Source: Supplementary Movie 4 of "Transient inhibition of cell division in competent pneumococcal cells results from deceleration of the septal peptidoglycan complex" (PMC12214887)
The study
The authors study how cell division is controlled in the bacterium Streptococcus pneumoniae when it becomes competent (able to take up DNA). They tag division and cell wall synthesis proteins with fluorescent proteins and film them in live cells with and without competence.

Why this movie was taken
It belongs to the description of cell wall enzymes in growing cells; the legend mentions no competence inducer, and the text cites it for non-competent cells. Cells (strain R4743) carry mNeonGreen fused to PBP2x, a septal peptidoglycan transpeptidase, expressed from its own locus. The single fluorescence signal, shown in grey, reports PBP2x. Time-lapse TIRF microscopy of cells lying flat, 37 °C, one frame every 3 s, 0 to 240 s (clock printed). Left: image sequence. Middle: average projection of the sequence (a still image). Right: kymograph of the particle targeted by the arrowhead, with a mobile cursor marking the current time. Scale bar 1 µm.

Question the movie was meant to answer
How does the PBP2x signal behave over time at the site of division?

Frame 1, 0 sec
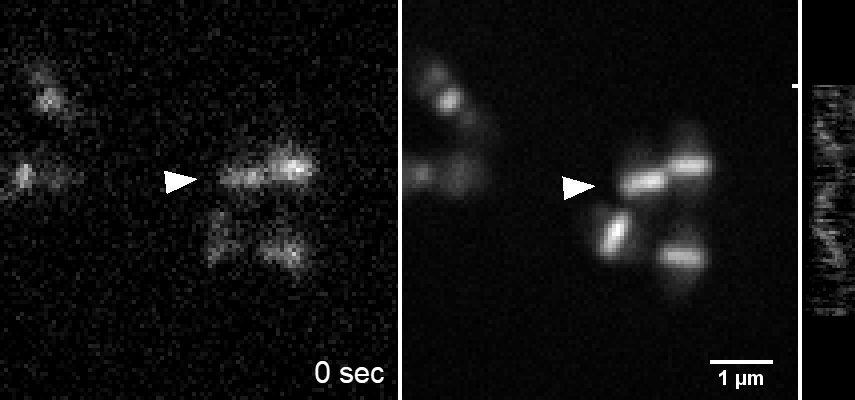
Each pneumococcus divides by building a cross-wall at midcell, where PBP2x crosslinks new septal peptidoglycan strands. In earlier work, PBP2x was found to act with the glycan polymerase FtsW, which makes those strands, within a division machine organised by FtsZ. PBP2x is anchored in the membrane with its catalytic domain outside, so an active complex should follow the ring around the cell as it adds wall. Earlier single-molecule tracking in this species found such circumferential movement, driven by wall synthesis rather than by FtsZ treadmilling (PMC6386697). Filming every 3 s tests whether PBP2x moves, pauses or exchanges at the septum.

At 0 s, PBP2x is already concentrated at division sites in several cells, as short bands that the time average sharpens to roughly 0.8 µm long. Because the cells lie flat and TIRF lights only the membrane near the glass, each band is probably the lower arc of a ring seen from the side. Within the arrowed band PBP2x is uneven, densest partway along and away from the arrowhead, which suggests clusters rather than a uniform ring, although the single frame is noisy. The kymograph, which covers the whole sequence, shows slanted traces suggesting sideways movement, but its pattern matches the neighbouring septum, side by side with the arrowed one, and not the arrowed septum itself. Both septa therefore need to be followed.

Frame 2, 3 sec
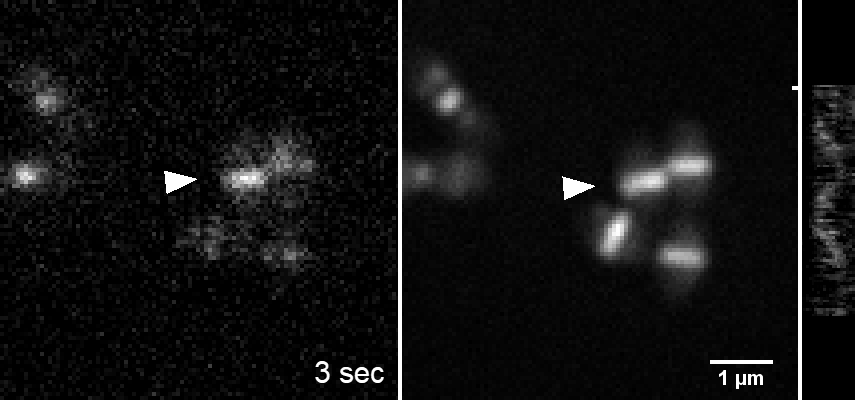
PBP2x stays at the same division sites over these 3 s, but how much of it each site shows changes unevenly. The arrowed septum brightens along its middle, while the septum beside it in the neighbouring group of cells dims and looks more diffuse. Bleaching alone would not brighten one site, and a uniform focus shift would not push neighbours in opposite directions, so PBP2x molecules may be exchanging between the septum and the surrounding membrane, or moving into and out of the thin TIRF layer. Local focus changes and noise could also contribute.

Directed movement cannot be read from this step. In earlier tracking of this species, PBP2x moved at roughly 20 nm per second, which would carry it only about 60 nm here, around one pixel. The arrowed peak stays within about that distance, so the off-centre cluster suggested at 0 s remains tentative.

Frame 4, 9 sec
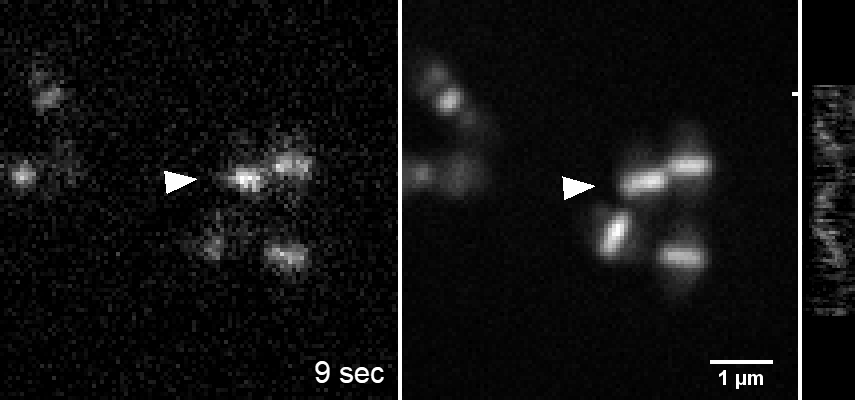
PBP2x stays at the arrowed septum for these 6 s without clear travel. Its densest patch remains within about one pixel (roughly 65 nm) of its earlier place, whereas steady movement at about 20 nm per second would have carried it about 120 nm. That fits a cluster that is pausing, or several unresolved molecules whose movements cancel out; noise still prevents a choice. Its persistence through successive frames makes the off-centre cluster more credible.

The neighbouring septum regains a compact PBP2x band by 6 s and keeps it, so its dimming at 3 s was transient and is weak evidence for exchange. The septum below also becomes a clearer band by 9 s. Both probably reflect small changes in how much of the septal membrane lies in the TIRF layer, although recruitment is possible. The tilted septum nearby stays faint despite its strong time average, so its PBP2x signal must be stronger later in the sequence.

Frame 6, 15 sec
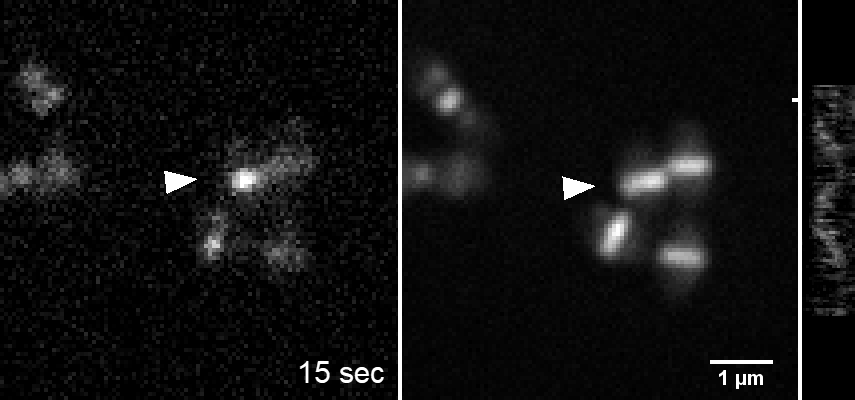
PBP2x in the arrowed septum gathers into one compact cluster over these 6 s. At 9 s it spreads unevenly along part of the band; by 15 s most of the signal lies in a spot only slightly wider than the optical blur, while the part farther from the arrowhead is weak. The peak shifts toward the arrowhead by only about a pixel, less than the roughly 120 nm expected at 20 nm per second. This probably reflects redistribution or unequal loss along the arc, with slow directed movement still unproven.

The tilted septum gains PBP2x at both 12 and 15 s, mainly toward its end farther from the arrowed septum, as its strong time average led us to expect. Meanwhile, the neighbouring septum and the one below it dim and blur. PBP2x clusters may be moving around each ring into and out of the TIRF layer, but uneven focus or cell tilt could produce the same opposite changes.

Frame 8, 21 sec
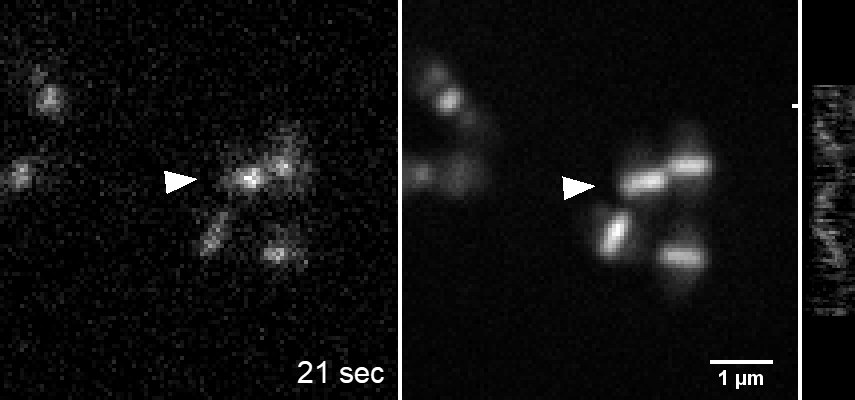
PBP2x in the arrowed septum now shifts slightly away from the arrowhead while staying clustered. The patch broadens at 18 s, and by 21 s its peak lies roughly 90 nm along the septum, weaker than at 15 s. That is about 15 nm per second, close to the speed reported for synthesis-driven movement, but it is barely more than one pixel and reverses the previous small shift. It may be the start of a directed run, or one cluster fading as another gains signal; several more steps in this direction would favour a run.

The tilted septum loses its end-weighted cluster, leaving PBP2x spread faintly along the arc, while the neighbouring septum and the one below regain compact spots. Their dimming at 15 s was therefore transient. In the group farther away, a diffuse patch fades as nearby signal sharpens. Clusters probably form and disperse or pass through the TIRF layer independently in each cell, although focus and noise remain alternatives.

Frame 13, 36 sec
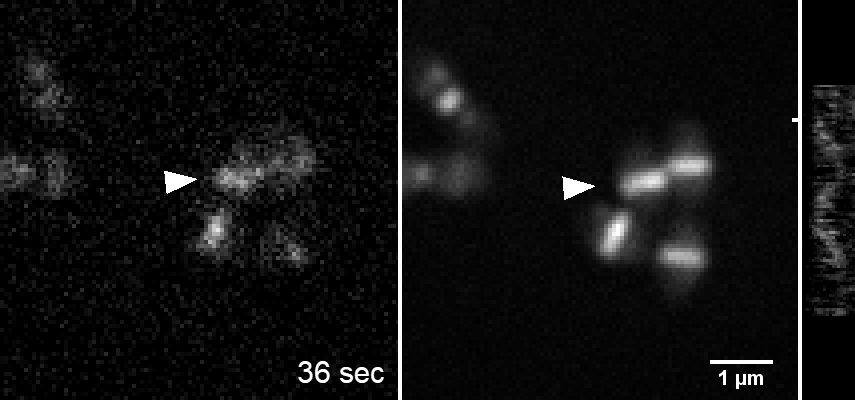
PBP2x in the arrowed septum extends the shift that began at 15 s into a slow candidate run, then loses it. Its cluster brightens at 24 and 27 s and keeps edging away from the arrowhead through 33 s, about 200 nm in 18 s, or 11 nm per second. That is slower than the mean reported for PBP2x in this species but within its spread (22 ± 13 nm per second, PMC6386697). The cluster loses about a third of its peak brightness by 30 s and a little more by 33 s, when a weak patch appears on the arrowhead side. By 36 s that side holds most of the signal, about 250 nm back. This is too far for synthesis-driven travel in 3 s, so one cluster probably faded while another formed or rotated into the TIRF layer.

The septum below gives a similar candidate. Its PBP2x is compact and brightest at 24 s, then fades as its peak shifts about 140 nm toward the far end by 36 s, again near 11 nm per second. A cluster rounding the ring would do this, although the signal splits at 33 s, so unequal loss remains possible.

The tilted septum gathers PBP2x into a compact cluster by 30 s and still has it at 36 s, so uniform bleaching or defocus cannot explain these differences.

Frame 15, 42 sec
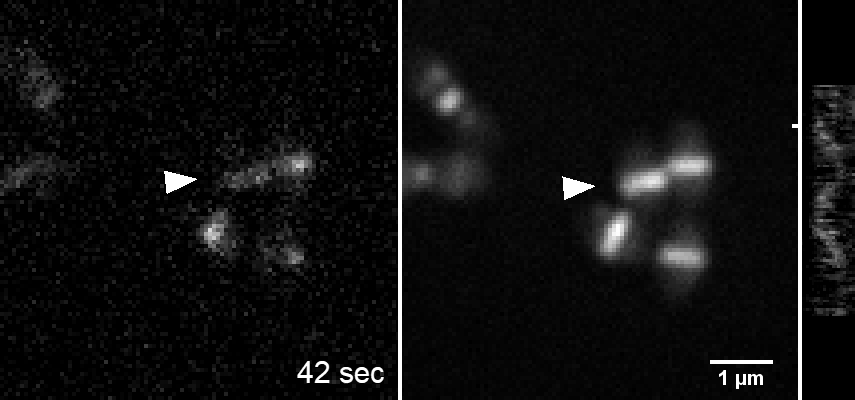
PBP2x in the arrowed septum forms only a short-lived cluster on the arrowhead side. The patch that appeared there by 36 s tightens into a compact spot at 39 s, then loses about half of its signal by 42 s, leaving weak PBP2x along the arc with a slightly brighter peak about 400 nm away. Synthesis-driven travel would cover only about 60 nm in that step, so this is probably loss or redistribution, by release, bleaching or rotation out of the TIRF layer, rather than a run.

The neighbouring septum does the opposite, gathering diffuse PBP2x into a cluster toward its far end, away from the arrowed septum, by 39 s and holding it there.

In the septum below, the candidate run stalls: its peak stays within about a pixel near the far end, where 120 nm was expected. The cluster may have paused, or may be rounding the side of the ring, where travel is foreshortened. The tilted septum dims at 39 s and recovers, its peak shifting only about 100 nm.

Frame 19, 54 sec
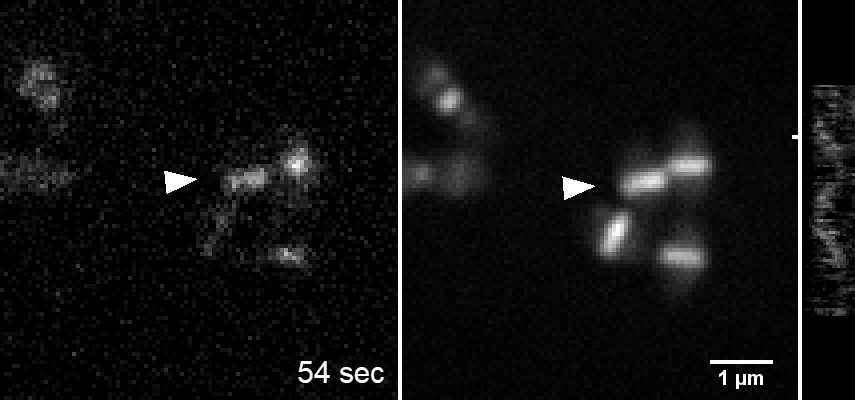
PBP2x in the arrowed septum re-forms a cluster that may now be making a directed run. The cluster appears at 45 s on the arrowhead side and broadens at 48 s with little travel. By 54 s the densest signal lies roughly 220–250 nm farther along the septum, an average near 25 nm per second from 45 s, broadly compatible with synthesis-driven movement. A weaker patch remains behind, so two clusters changing in brightness could also explain the shift; further travel the same way would favour a run.

The tilted septum loses its compact cluster by 45 s, leaving PBP2x strung along the arc and fading through 54 s, probably through dispersal, bleaching or exit from the TIRF layer.

In the neighbouring septum and the one below, signal spreads off the septal line at 45 s, then gathers again. Some of this may be PBP2x diffusing in the cell-body membrane, although focus could contribute. The neighbouring septum keeps its cluster near the far end, where it brightens by 54 s. The lower septum's peak lies 150–200 nm back from the far end by 54 s, weakening its earlier candidate run.

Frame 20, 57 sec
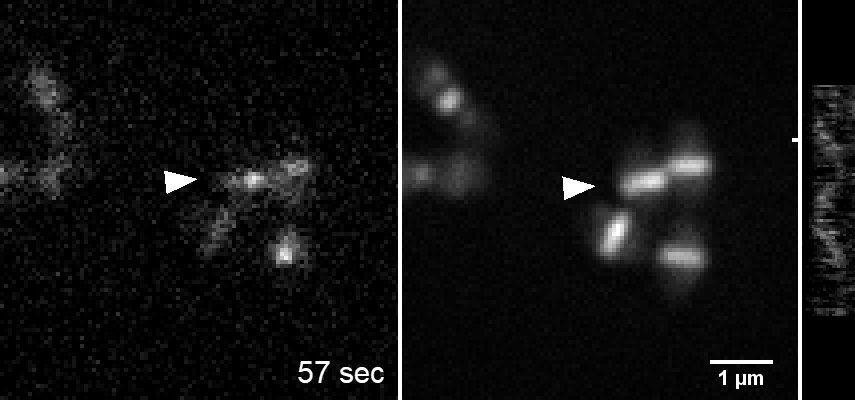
PBP2x in the arrowed septum condenses but does not clearly advance. The leading patch tightens into a compact, brighter cluster at nearly the same place, while the patch left behind nearer the arrowhead fades. Synthesis-driven movement would add only about 60 nm, or one pixel, in this step, so the possible run is neither extended nor excluded. The uneven fading does strengthen the alternative that two clusters were changing in brightness.

The neighbouring septum and the one below again change in opposite directions. The neighbouring septum loses its compact peak, and PBP2x spreads faintly off the septal line, probably by diffusion in the cell-body membrane or through a local change of focus. The septum below gathers its elongated band into a bright cluster, with a halo extending to one side of the septum. Its peak edges less than a pixel farther back, giving the earlier candidate run no support. The tilted septum remains faintly labelled along its arc.

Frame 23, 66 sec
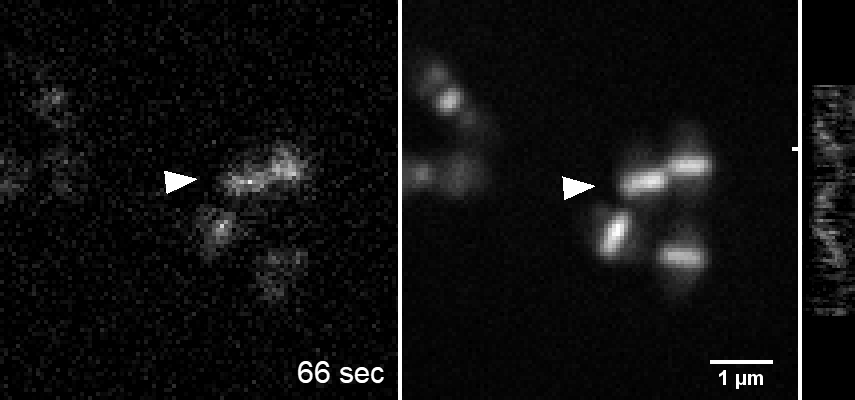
PBP2x in the arrowed septum turns back toward the arrowhead instead of extending the earlier shift. Its brightest signal steps from the 57 s position to about 140 nm back by 63 s, and a lobe lies about 240 nm back by 66 s, near 26 nm per second. That is a candidate directed run, broadly compatible with synthesis-driven movement. At 66 s, however, PBP2x fills much of the arc, with a second lobe of similar brightness near the 57 s position. More than one cluster therefore shares the arc, and unequal gain and loss could imitate part of the movement.

The neighbouring septum brightens and its PBP2x weight shifts off the far end toward the arrowed septum, though it is split at 60 s and broad at 66 s. It may be the start of a run there.

The tilted septum regains PBP2x, first toward its end away from the arrowed septum at 60 s, then progressively closer to that septum. The shift, 200–300 nm in 6 s, exceeds the usual synthesis-driven speed, so redistribution probably contributes.

The septum below stretches along its arc, regathers toward the far end, then keeps only diffuse signal, largely off the septal line, by 66 s. Dispersal into the cell-body membrane or local defocus could explain this; uniform bleaching could not, since its neighbour brightens.

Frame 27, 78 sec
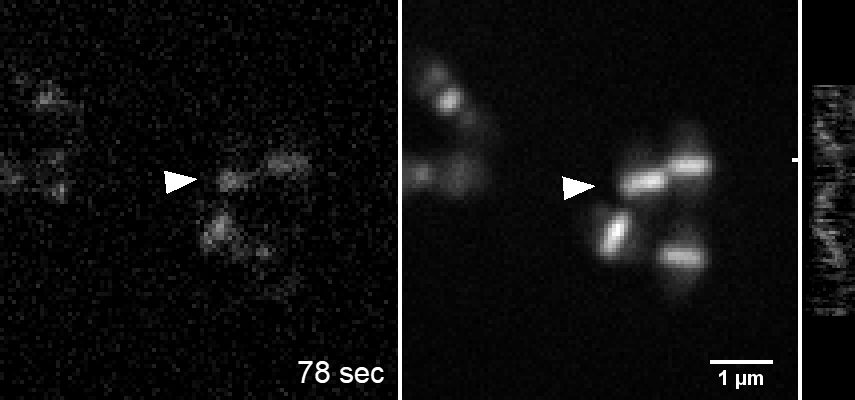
PBP2x in the arrowed septum resolves into two clusters, about 350–400 nm apart, by 69 s. The one nearer the arrowhead completes the shift seen since 57 s: it lies about 80 nm farther toward the arrowhead than at 66 s, giving some 320 nm in 12 s overall, near 27 nm per second. It then stays within about a pixel of its 72 s place through 78 s, as if paused or turning the side of the ring, where movement is foreshortened. The other cluster fades by 75 s, so a moving and a separate cluster probably shared this arc.

The neighbouring septum dims and broadens, but its PBP2x keeps moving toward the arrowed septum. Its peak lies nearly 300 nm from the 54 s position by 78 s, about 12 nm per second, though it spans both sides of the arc at 75 s. This slow drift over many frames resembles a processive run better than a single jump does.

The tilted septum keeps one cluster roughly in place while a second, near 400 nm away, appears at its far end at 72 s. By 78 s the two are joined in a brighter band, perhaps through recruitment or movement into the TIRF layer.

The septum below spreads diffusely at 75 s, and by 78 s keeps mainly a weak spot near the tilted septum. Membrane diffusion or defocus could explain that.

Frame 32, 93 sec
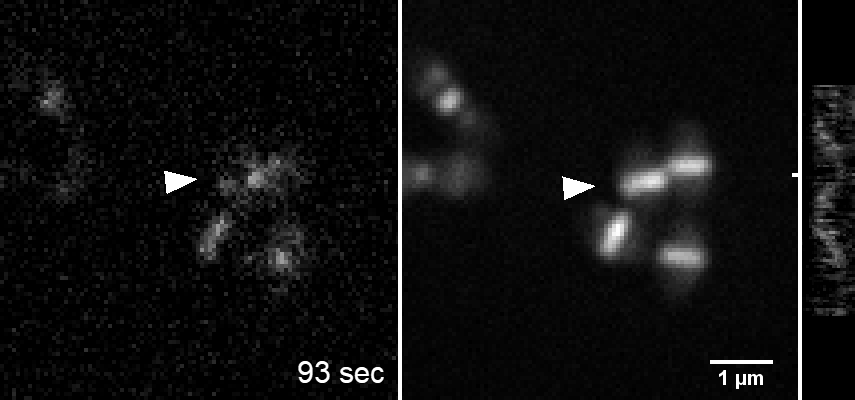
PBP2x in the arrowed septum now reverses, shifting away from the arrowhead. The cluster held near the arrowhead at 78 s moves about 140 nm along the arc by 84 s while becoming compact and brighter, near 23 nm per second. That matches synthesis-driven movement, so the pause suggested earlier may have ended. The cluster then dims and broadens at 87 s, and by 90 s the peak lies about 250 nm farther on, too far for one run in 3 s. A weak patch also remains nearer the arrowhead, so a second cluster probably takes over the brightest position, which barely moves by 93 s.

The neighbouring septum completes its slow shift. Its PBP2x reaches the end facing the arrowed septum by 81–84 s, about 350 nm from the 54 s position, and stays near there, dim, through 93 s. The average from 54 to 90 s is close to 10 nm per second, slow but within the spread reported for PBP2x.

The tilted septum keeps its compact cluster through 84 s, then broadens and fills much of its arc by 93 s.

The septum below stays diffuse until 87 s, then regains a bright cluster at 90 s and holds it. Recruitment or entry into the TIRF layer could do this; local refocusing remains possible, but its neighbours do not brighten equally.

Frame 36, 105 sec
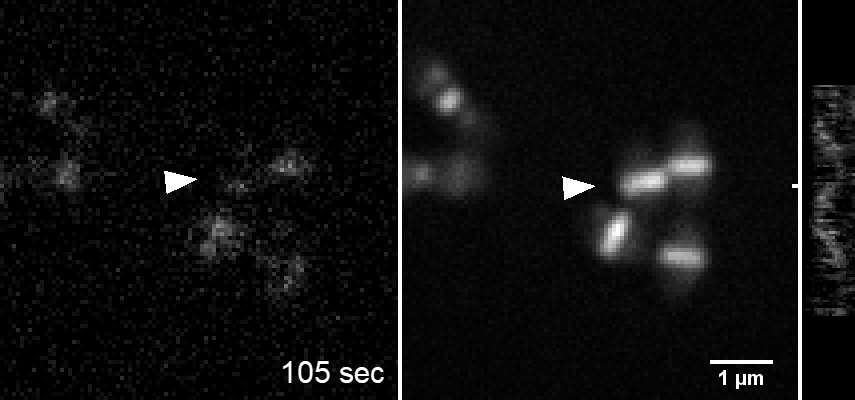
PBP2x in the arrowed septum makes another steady candidate run, this time toward the arrowhead. After barely moving from 93 to 96 s, its brightest cluster shifts about 100 nm at each step through 105 s, roughly 300 nm in 9 s. At a little over 30 nm per second, this is broadly compatible with synthesis-driven movement. It runs opposite to the 78–84 s candidate, so complexes may travel both ways around one ring. The cluster fades by 105 s near the end of the arc, as if leaving the TIRF layer around the cell's side, but bleaching or unequal loss remains possible.

The neighbouring septum moves the other way over the same seconds. Its PBP2x leaves the end facing the arrowed septum and reaches mid-arc by 105 s, nearly 300 nm away, although most of this falls in one step at 99–102 s, when the signal is weak. Opposite travel in adjacent cells cannot come from a shift of the whole field.

The tilted septum broadens, then resolves at 102 s into two clusters about 350–400 nm apart, both still discernible at 105 s. The arrowed and neighbouring septa also sharpen at 102 s, so refocusing probably contributes.

The septum below loses its bright cluster by 96 s, leaving mostly diffuse PBP2x off the septal line by 105 s; its recovery at 90–93 s was transient.

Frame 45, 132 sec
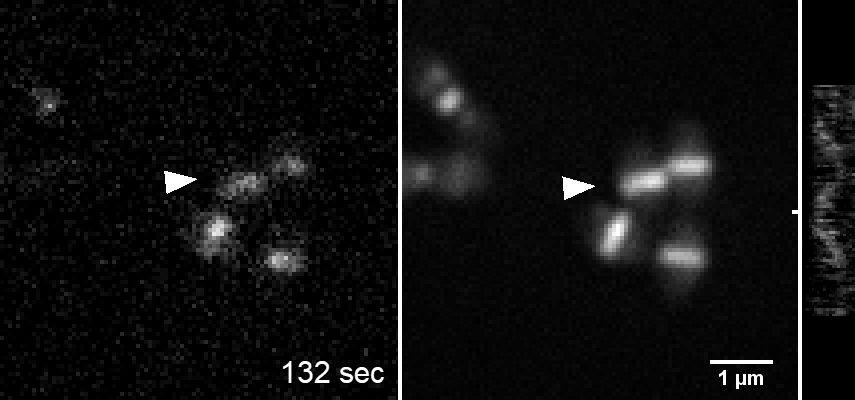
PBP2x in the arrowed septum keeps reorganising rather than completing the run toward the arrowhead. A weak patch persists on that side at 108 s and brightens by 114 s with only slight net travel, alongside a second cluster almost 400 nm away, so my suggestion that the cluster was leaving around the cell's side now looks less likely. Signal rises between the two by 120 s and is compact near mid-arc at 123 s. It fades by 126 s, and PBP2x fills much of the arc by 132 s, so several complexes probably overlap.

The neighbouring septum gives clearer movement. Its cluster continues from mid-arc toward the far end, arriving about 100 nm farther on by 117 s. Counted from 96 s, it covers nearly 400 nm in 21 s, about 17 nm per second, opposite to its slow shift at 54–90 s. That fits processive travel in both directions around one ring. Afterward it mostly stays on the far-end side, apart from a broad signal near 123 s.

The tilted septum gathers PBP2x into a bright band by 114 s and keeps it through 132 s, its peak moving about 150 nm toward the arrowed septum. The septum below regains a compact cluster by 132 s after diffuse, shifting signal, through recruitment, TIRF entry or refocusing. Meanwhile, the lower site in the distant group nearly loses its signal, so these changes remain local.

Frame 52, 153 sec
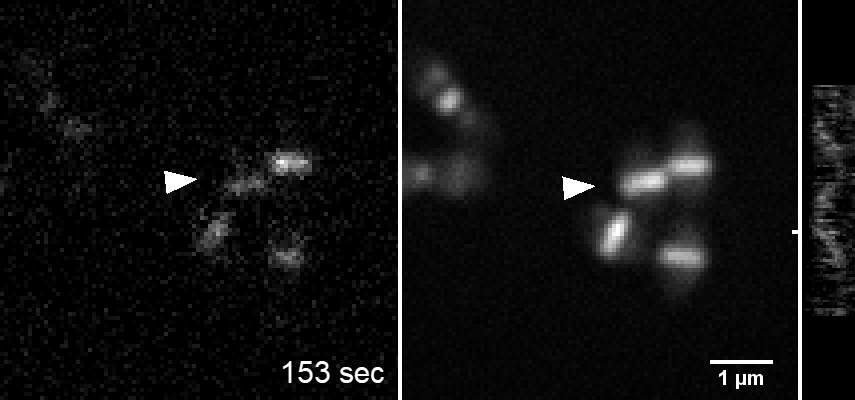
PBP2x in the arrowed septum loses its filled arc rather than building on it. At 135 s the signal spreads faintly, partly off the septal line, as diffusion in the cell-body membrane or defocus would produce. By 138 s two weak clusters lie about 350–400 nm apart, supporting the overlap inferred at 132 s. PBP2x gathers on the arrowhead side at 150 s but is weak along the arc again at 153 s, so no directed run is resolved.

The septum below keeps a compact cluster through 147 s, longer than its earlier recoveries. Its peak holds until 138 s, then moves about 200 nm away from the tilted septum by 153 s, quickest at first. The average is close to 13 nm per second, a candidate for slow synthesis-driven movement, although the cluster dims from 150 s.

The neighbouring septum keeps its PBP2x near the far end from 135 to 150 s, within about 80 nm, while its brightness rises and falls repeatedly. A paused cluster, or a site refilled by new molecules, would look like this. At 153 s it becomes a bright band along the arc, arguing against uniform bleaching; recruitment, TIRF entry or local refocusing could explain it.

The tilted septum dims at 135 s, recovers through 147 s and fades by 153 s, so its sustained occupancy ends.

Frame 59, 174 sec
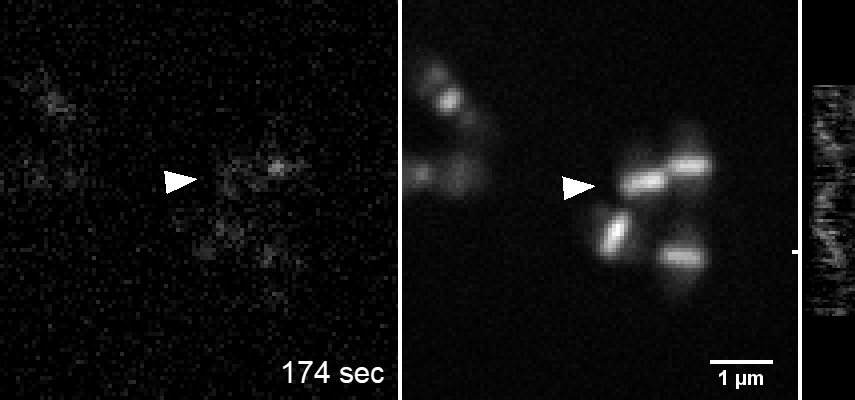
PBP2x in the neighbouring septum makes the clearest directed run so far. Its cluster, compact through most of the interval, moves from near the far end at 156 s toward the arrowed septum, advancing with only one small backward step and lying nearly 300 nm farther on by 174 s. That is about 15 nm per second, within the range reported for PBP2x moving with wall synthesis, and opposite to the 96–117 s run in the same septum. The cluster stays resolved at 174 s, so the movement is hard to explain as one patch fading while another appears. Slow rolling of the cell could add to it.

The arrowed septum does not share this run. Faint signal gathers near mid-arc by 159 s, becomes compact at 162 s and stays within about a pixel through 168 s, where steady travel would add about 130 nm. At 171 s two lobes about 300 nm apart brighten, again suggesting several clusters on one arc, but by 174 s only weak, dispersed PBP2x remains.

The tilted septum and the one below also fade into scattered patches by 174 s. Because the neighbouring cluster persists, a uniform loss of focus cannot account for all of this; local tilt, bleaching, or PBP2x leaving those septa could contribute.

